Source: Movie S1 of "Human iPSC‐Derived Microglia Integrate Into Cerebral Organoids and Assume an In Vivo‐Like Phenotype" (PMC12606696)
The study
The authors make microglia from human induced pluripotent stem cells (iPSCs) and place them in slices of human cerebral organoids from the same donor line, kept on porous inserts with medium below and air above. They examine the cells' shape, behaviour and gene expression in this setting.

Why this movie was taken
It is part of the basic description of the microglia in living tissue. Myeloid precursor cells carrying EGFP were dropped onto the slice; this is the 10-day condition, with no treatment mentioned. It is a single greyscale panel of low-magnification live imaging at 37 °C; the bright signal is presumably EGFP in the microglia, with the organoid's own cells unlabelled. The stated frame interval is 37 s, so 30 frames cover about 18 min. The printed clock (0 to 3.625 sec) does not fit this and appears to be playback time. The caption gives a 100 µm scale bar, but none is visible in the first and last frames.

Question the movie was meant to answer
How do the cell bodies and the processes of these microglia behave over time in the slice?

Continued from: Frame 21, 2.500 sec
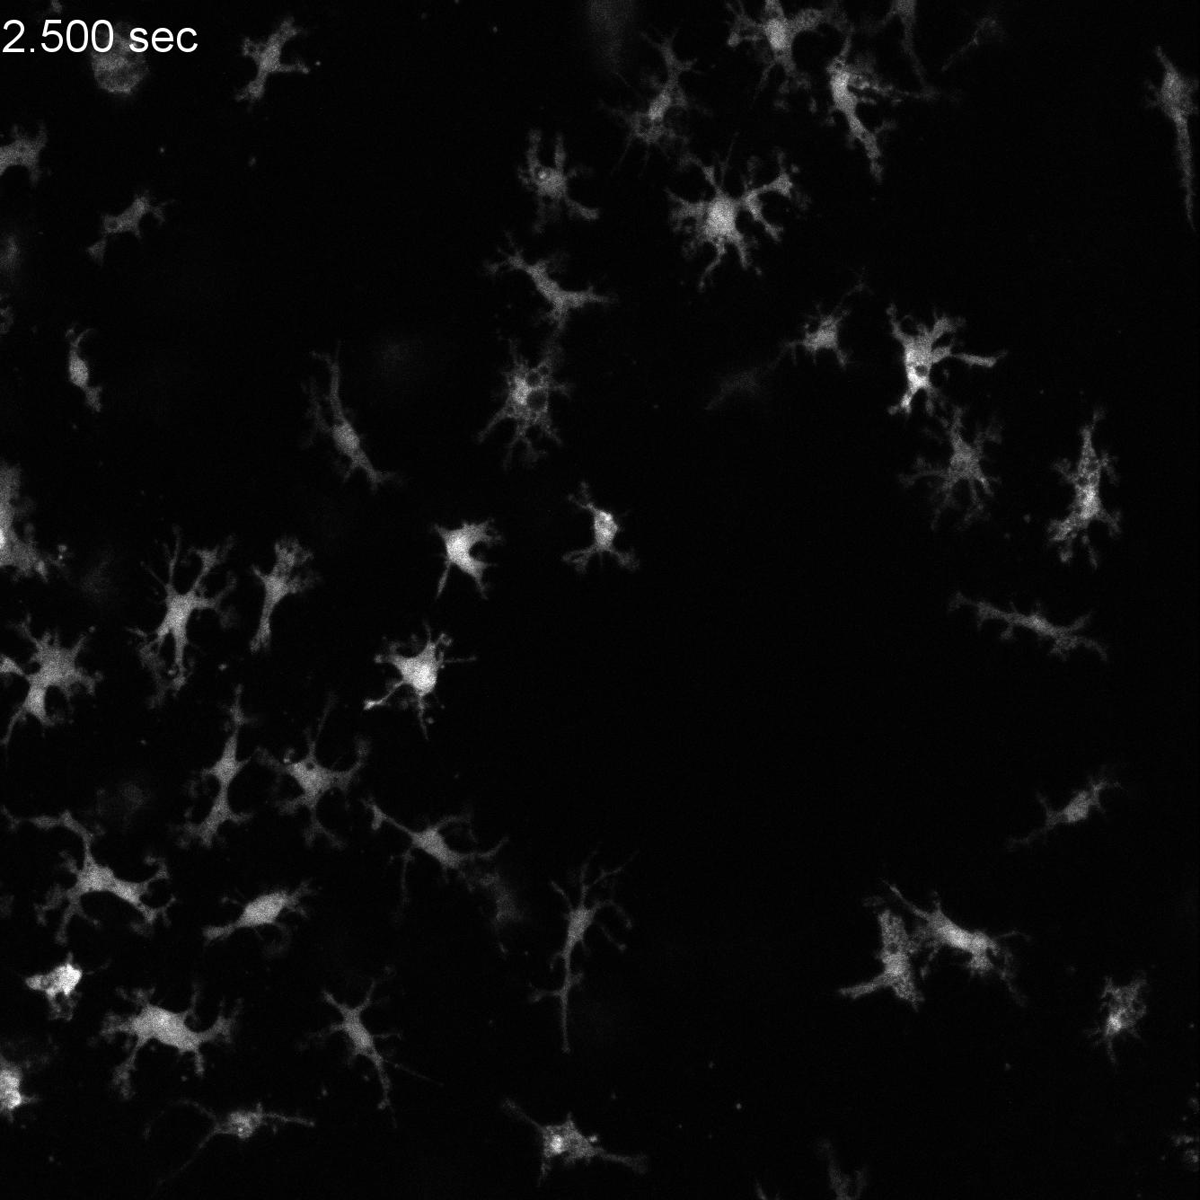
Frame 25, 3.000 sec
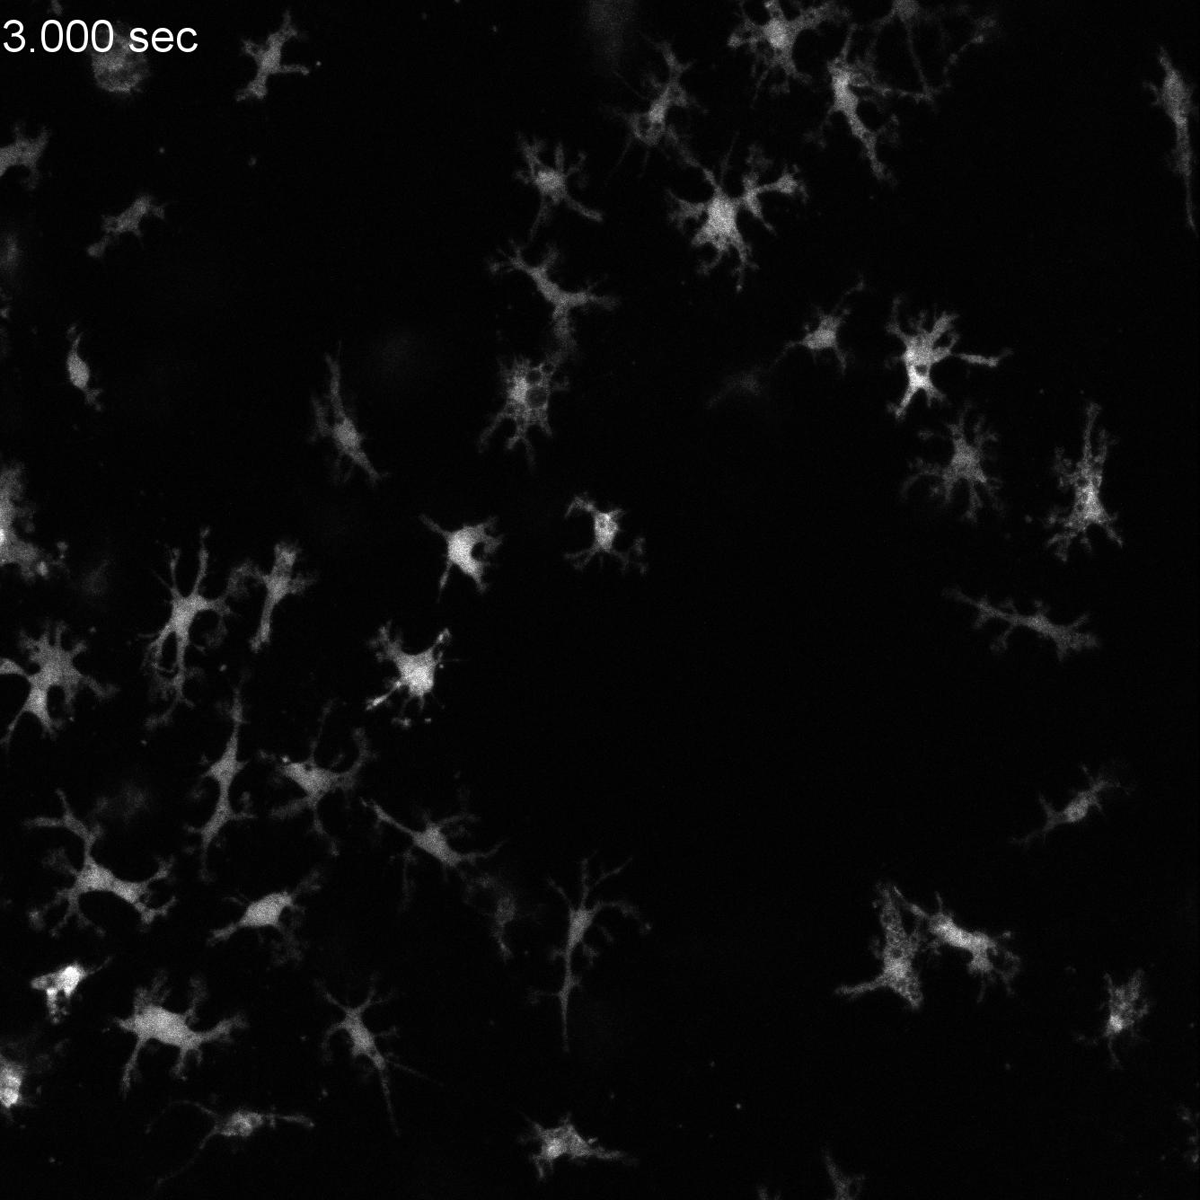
The microglia now bring some of their arms against neighbours while abandoning other routes, still from nearly stationary bodies. In the left-hand group, the two cells that had touched briefly reach for each other: the neighbour extends a prong, and a curved side arm from the first cell meets it, forming an arch that holds into the last frame here. A second, lower arm nears the neighbour's foot and recoils within about 37 seconds. Tips may lie at different depths, but one pair of cells seems able to keep one contact while dropping another.

The cell that had stretched toward the left edge pulls that arm partly back and raises a prong from the same branch, so a retained shaft can redirect its search by swapping tips. The bright cell below and left of the one bordering the cell-poor area loses both the side arm facing that area and its long lower process, which had been shortening, yet keeps the straight arm toward the left-hand group and thickens an upper arm at its tip. Local competition for actin or membrane could link these changes, but that is a guess.

The compact cell exchanges its looped frill for stubby lower lobes and keeps a thin spike, so it probes too, at short range. The steady tail again keeps its length.

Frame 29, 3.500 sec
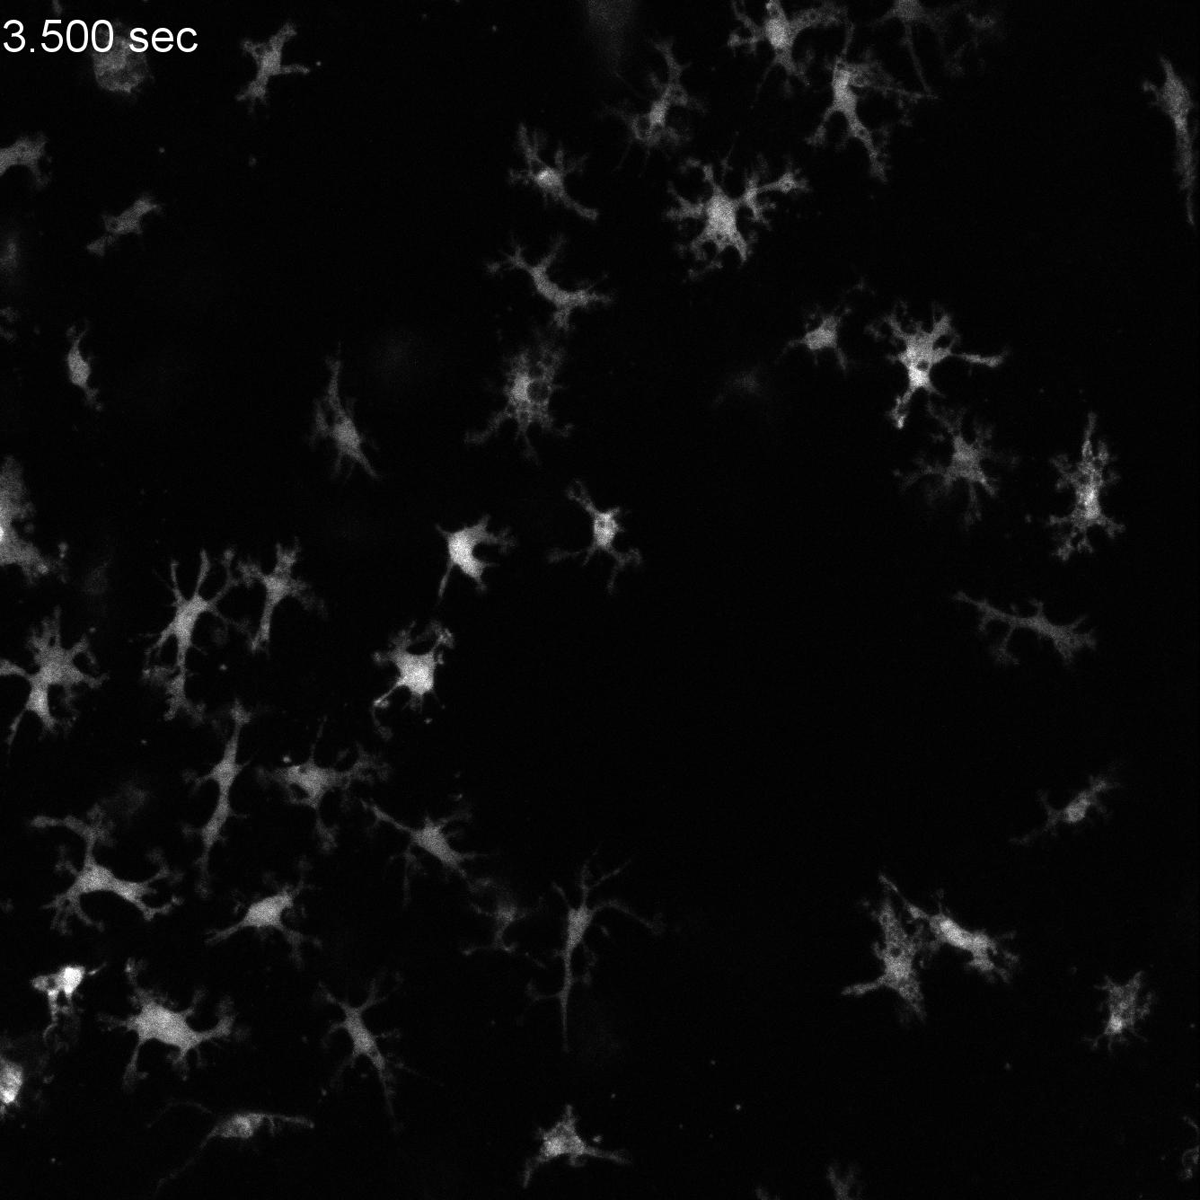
The microglia make and release close contacts within a minute or two, without moving their bodies. In the left-hand group, the arch between two neighbours holds for most of the interval and loosens by the end, when the arm swings its tip upward beside the neighbour's prong. Meanwhile the lower arm reaches the neighbour's foot midway and backs off one frame later. Above the cell-poor area, another cell repeatedly lowers and lifts its foot over the heavily vacuolated cell beneath it. Touching that comes and goes is as well explained by ordinary arm turnover as by contact repulsion, and touching tips may lie at different depths.

New searching continues elsewhere. The small cell bordering the cell-poor area straightens its hooked upper prong and extends a long sideways arm, returning to a type of route it had given up. The steady-tailed cell also lengthens an arm from its soma toward the cell-poor area. The faint cell beside it spreads two lateral branches, although it may partly be entering focus. The compact cell turns its lower lobes into a thin, curled frill.

After about 17 minutes, most somata have barely shifted while many arms have been rebuilt, supporting surveillance rather than crawling; the exception is the left-group neighbour, whose body moved earlier and has since stayed put.

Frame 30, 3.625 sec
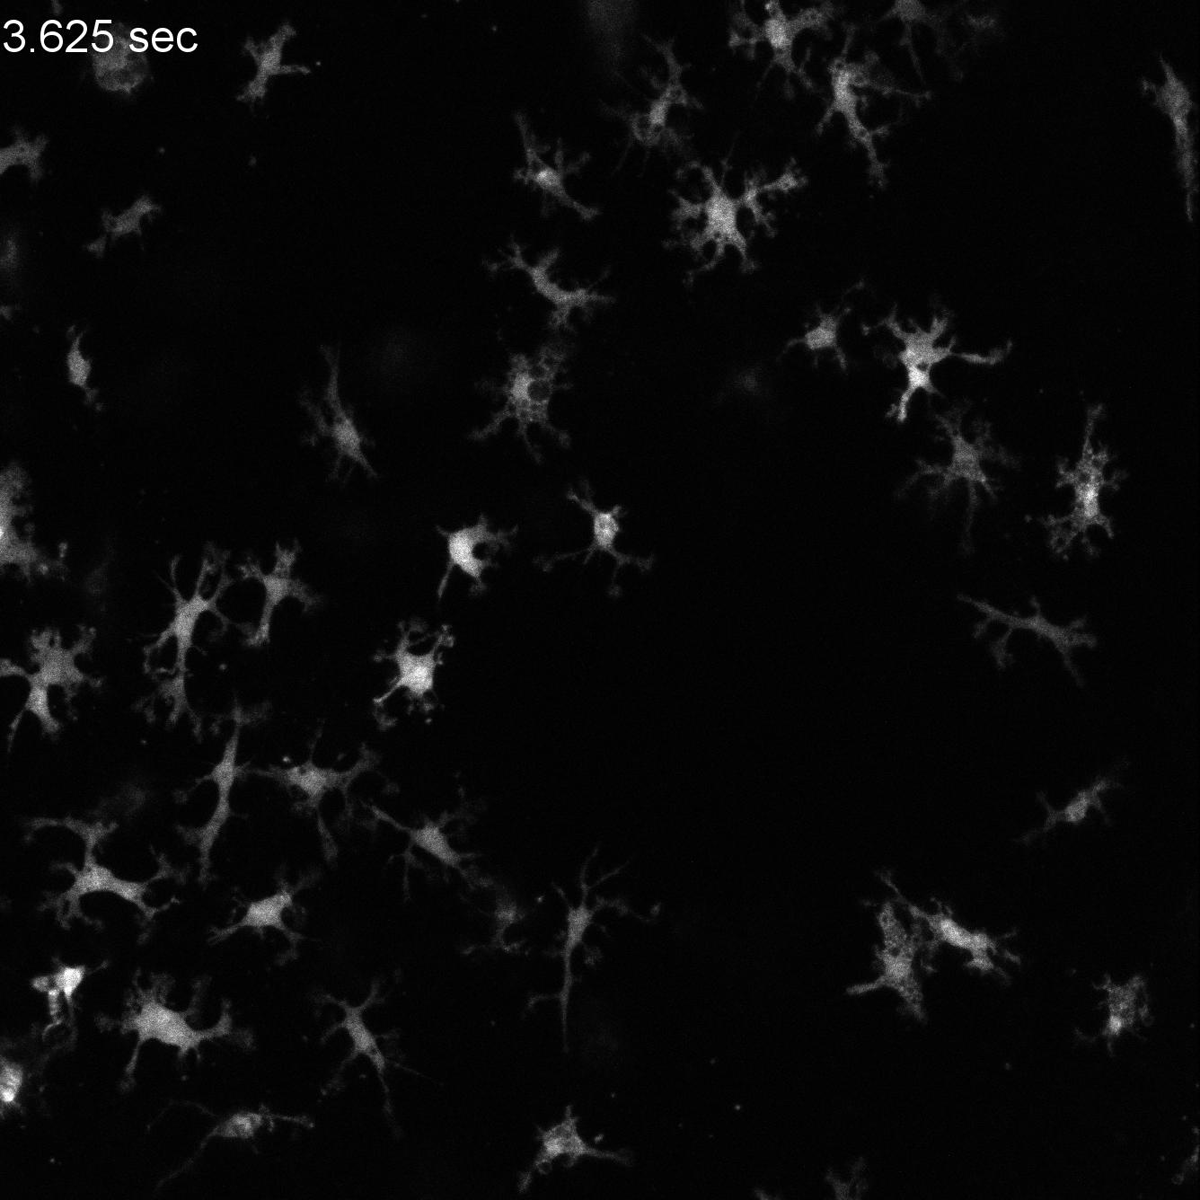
In this last 37 seconds the microglia reshape tips and arms from bodies that hold still, so a single frame interval is enough for visible remodelling. The large lower-left cell lowers its tall, bulb-tipped arm and spreads short, frilled prongs along that side, fitting fast branched-actin turnover in thin protrusions. A cell in the left-hand group with a small vacuole in its soma extends a thin arm across to the slender cell beside it, while that slender cell widens its upper tip into a broad spread just as another neighbour's lower arm fans out above it.

Between the two cells that had formed an arch, the upper arm has now parted from the neighbour's prong, but the lower arm comes back to the neighbour's foot, which it had touched and left about two minutes before. Repeated, reversible touching at different points fits ordinary turnover as well as contact repulsion, and tip depths remain uncertain.

Over about 18 minutes, most somata stay nearly fixed while many arms turn over, though cells differ in reach and one body has shifted. This resembles surveillance in the brain, but the movie does not show what the tips sense.

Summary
Ten days after reaching the organoid slice, these EGFP-labelled microglia survey mostly from nearly fixed bodies, extending and withdrawing branched arms. Frilled or bulbous tips probably advance by branched-actin assembly, and arms retreat by disassembly and contraction, though neither is labelled here. In the brain, such sampling finds debris and injury signals.

At 37 s per frame, clock 0 to 3.625 spans about 18 min. By clock 1.000 (about 5 min), the large lower-left cell has drawn out a slender, bulb-tipped arm; by 2.000 (about 10 min) it has lost that arm and spread short ones. The small cell bordering the cell-poor area has a long sideways branch at 2.000, has shortened it and grown arms on its other flank by 3.000 (about 15 min), and carries long splayed arms at the end. The slender cell below that area keeps its long tail but changes its side twigs, so arms differ in stability. Not every loss is made good: the slender cell at the left edge withdraws its lower process early and never regrows it, and a few cells in the upper left end with shorter arms. Neighbours touch and separate, sometimes within 37 s, without a common heading across the field.

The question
Most cell bodies stay in place while processes are continually remodelled. Allowing for a slight drift of the whole field, most somata move by less than half a soma width and none crawls away. The clear exception is a cell in the left-hand group, whose bright body shifts by about one and a half soma widths along its own axis, mostly between 1.000 and 2.000, as its lower process shortens, and then stops. Processes change length, number and direction within minutes, best seen in the lower-left cell (0.000, 1.000, 2.000) and the small cell bordering the cell-poor area (2.000, 3.000, 3.625). The area covered by the cells overlaps by about 78% from one frame to the next but only about 52% between first and last. The movie answers the question clearly in qualitative terms. It is partial for speeds and longer behaviour: no scale bar is visible, depth is unresolved, and 18 min could miss slow migration.

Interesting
First, contacts between microglia differ in duration. Two cells at the lower right stay closely apposed throughout, while a pair in the left-hand group touches for a single frame just after 2.000, keeps an arch from just before 3.000 to about 3.500, and touches repeatedly at a second site. Contact repulsion, selective adhesion or ordinary turnover could each contribute, and arms may lie at different depths. Confidence in the closeness is fairly high, in true contact low. Two-colour mosaic microglia imaged in z-stacks would test it.

Second, the cell above and left of the cell-poor area holds round dark compartments from the first frame to the last, the largest about as wide as a typical soma, and a bright cell at the upper right gains one between 2.000 and 2.500, after repeatedly raising thin rings at one process. Their persistence favours vacuoles over gaps between folded arms; they could be phagosomes or macropinosomes. Confidence is fairly high that the long-lasting ones are vacuoles, low about cargo or a link to the rings. Fluid-phase dextran, pH-sensitive debris and LAMP1 labelling would distinguish these.

Third, the cell-poor area remains unoccupied, even as bordering cells probe near its edge. It may be a cavity, unfavourable matrix or unevenly seeded tissue. Confidence that it persists is high, in the cause low. Nuclear, SOX2 and laminin staining plus longer imaging would help.

